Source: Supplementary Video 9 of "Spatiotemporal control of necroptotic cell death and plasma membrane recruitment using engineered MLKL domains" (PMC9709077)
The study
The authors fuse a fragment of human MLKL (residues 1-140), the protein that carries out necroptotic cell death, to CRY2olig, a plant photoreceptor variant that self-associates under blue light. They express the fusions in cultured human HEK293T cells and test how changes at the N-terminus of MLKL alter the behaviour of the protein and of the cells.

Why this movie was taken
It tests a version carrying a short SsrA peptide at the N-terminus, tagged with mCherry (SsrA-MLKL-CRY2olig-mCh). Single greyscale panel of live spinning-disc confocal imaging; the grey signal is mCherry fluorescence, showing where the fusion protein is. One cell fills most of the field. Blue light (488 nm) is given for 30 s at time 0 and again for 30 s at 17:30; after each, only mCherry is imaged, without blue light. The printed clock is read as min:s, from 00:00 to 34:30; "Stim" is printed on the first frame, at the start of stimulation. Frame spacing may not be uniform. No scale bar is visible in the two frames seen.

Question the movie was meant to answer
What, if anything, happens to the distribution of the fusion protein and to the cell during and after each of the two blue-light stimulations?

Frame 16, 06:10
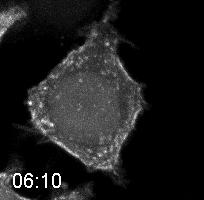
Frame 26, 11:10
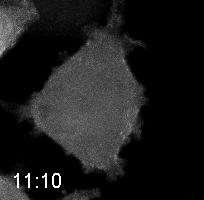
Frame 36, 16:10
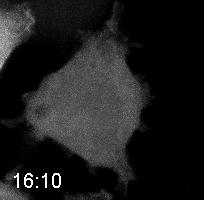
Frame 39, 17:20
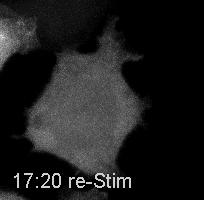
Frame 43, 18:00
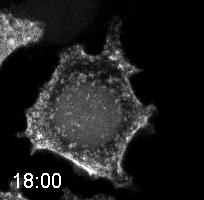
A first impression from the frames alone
Edge protrusion runs opposite to membrane binding of the fusion, in both light cycles and in two cells. Seen: while the rim is strong (about 00:40-04:40 and 18:00-21:30) the margins are mostly taut, straight or smoothly concave, with one thin lamella starting early at 20:00-21:00. As the rim fades (about 07:10-15:40 and 24:30-33:00) they become ragged, with fans, ruffled lobes and thin sheets. The brighter neighbour behaves similarly: its tip is a smooth point at 18:00-22:30 and a spreading ragged sheet from about 25:30. The notes treated the neighbour's motility as evidence against a link, but it also carries the fusion and responded to the light, so it is a second treated cell and not a control. Known: the MLKL bundle binds phosphoinositides, which also regulate actin, cortex attachment and adhesion. Inference: clustered bundles may reversibly mask these lipids or stiffen the cortex, and their release may cause a protrusive rebound. The fusion would then be a reversible, non-lethal switch on edge activity. A small calcium leak or an effect of blue light alone could also do this.

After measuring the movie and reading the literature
One cell edge ruffled as MLKL left it
On one side of one cell, thin ruffles grew after a light-recruited MLKL fusion let go of the membrane in both of two light cycles, but the other side showed no such link in either cycle, so ordinary ruffling plus changes in visibility remain the likelier account.

The tests this claim needs, an independent shape marker, CRY2olig-mCherry without MLKL, and many cells, are not in the movies and cannot be run. What can be counted is one cell, two light cycles, two margins and one neighbour.

Blue light drives the fusion to the membrane; the rim brightens about 1.7-fold and fades over some ten minutes, twice. On the right margin thin sheets are fewer at peak binding than after release in 2 of 2 cycles. On the left margin this fails in 0 of 2: a fan stands out at 02:10-04:10, at the height of binding, and the side stays quiet through the second release.

The label is also the ruler. Binding roughly halves the soluble fusion that fills thin sheets, and dimming the pre-light frame by that much reproduces much of the smoothing at light onset (111 to 49-63 predicted, 27-43 observed). I therefore repeated the measurement with a threshold scaled to the soluble signal. The right margin kept its pattern (14 then 99; 319 then 803), so visibility is not the whole story and some growth is real. The left showed none (correlation +0.07 and +0.50). Detrending leaves a clear link in 1 of 2 right cycles. In cycle 2 right sheets also grew during maximal binding, from 42 to 319, and shrank after 28:00 with nothing bound.

The movie also jumps at the second pulse. Between printed 17:10 and 17:20 the field shifts 4.3 pixels and both margins lose more than half their sheets, while the rim barely moves. The paper labels this outline '16.5 min recovery'. Lost time or refocusing is likely (inference), so the second smooth state began before binding.

The neighbour's tip narrows from 33 to 17 pixels and widens to 34 in cycle 2, but its thin-sheet cycle disappears once brightness is normalised, and the tip advances while bound.

Elsewhere, cells ruffle before light in Video 5, and one lit fusion-free cell in Video 8 varies 3.4-fold. Lethal FLAG-MLKL is followed by ruffle loss within two minutes, confounded by calcium entry and death.

The lipid-masking mechanism is untested here and meets a negative: the paper's construct does not displace a PI(4,5)P2 sensor at 20 s, and does not raise calcium. The nearest paper opened switches edges with RhoA activators; blue light alone changes motility.

Ruffling on one margin is real; its coupling to MLKL is not established.

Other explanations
Membrane-bound MLKL reversibly restrains the edge (about 8%). For: right margin 2 of 2 cycles; neighbour tip narrows then widens in cycle 2; ruffles lost in Video 5 (right cell 5829 to 2299 px between 01:00 and 02:00, before break-up). Against: left margin 0 of 2; right sheets rise from 42 to 319 px while binding is maximal (lamella from about 19:00); ruffles fall after 28:00 with the rim off; Video 5 is lethal, and a second bright cell there also loses ruffles.

PI(4,5)P2 masking as the mechanism (about 3%). Against: this construct does not displace PH-PLCdelta1 at 20 s (Fig. 6J). Other lipids and later times untested.

Calcium leak (about 3%). Against: no GCaMP6 rise (Fig. 6E,F; n=10 cells per the legend).

Blue light itself (about 11%). Blue light raises or lowers PC3 motility by intensity; no lit CRY2olig-only cell to test it.

Pure visibility artefact: not sufficient.

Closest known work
Nearest opened: PMC12113259 (passages). Light-driven membrane recruitment of RhoA GEFs causes protrusion or retraction depending on level; recruiting the PH domain alone gave neither clearly. Same kind of assay, but active GEFs, not MLKL.
PMC9709077 (source, passages): reversible recruitment of this fusion in this cell; edges not measured.
PMC8718804 (passages): blue light alone changes PC3 motility by intensity; 24 h tracking, no fusion.
PMC11967802 optoMLKL (keyword passages): only a count of necrotic morphology came up.
PMC8438606 LiPOP and PMC7305196 MLKL trafficking: abstracts only, not opened.
Left as new: only an uncontrolled one-margin correlation with non-lethal MLKL binding. 7 searches returned no report of it.

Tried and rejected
Whole-cell area and solidity: contaminated by the dim touching neighbour and text; replaced by left and right sectors. Frame 49: segmentation outlier (core 9485 px), interpolated in checks. Roughness at the 40-level contour: cuts into depleted cytosol at peak binding. Neighbour thin fraction below a fixed grey level: follows brightness, no cycle once normalised. Saturation: at most 36 pixels per frame; background clipped at 0, so thin sheets can vanish. Repeated frames: none. Scaled threshold assumes thin sheets carry soluble fusion only; membrane label in them would make it over-count at peak binding (inference). Video 6: rounds and blebs, no reversal. Video 3: calcium-driven GCaMP brightening alters edge visibility.

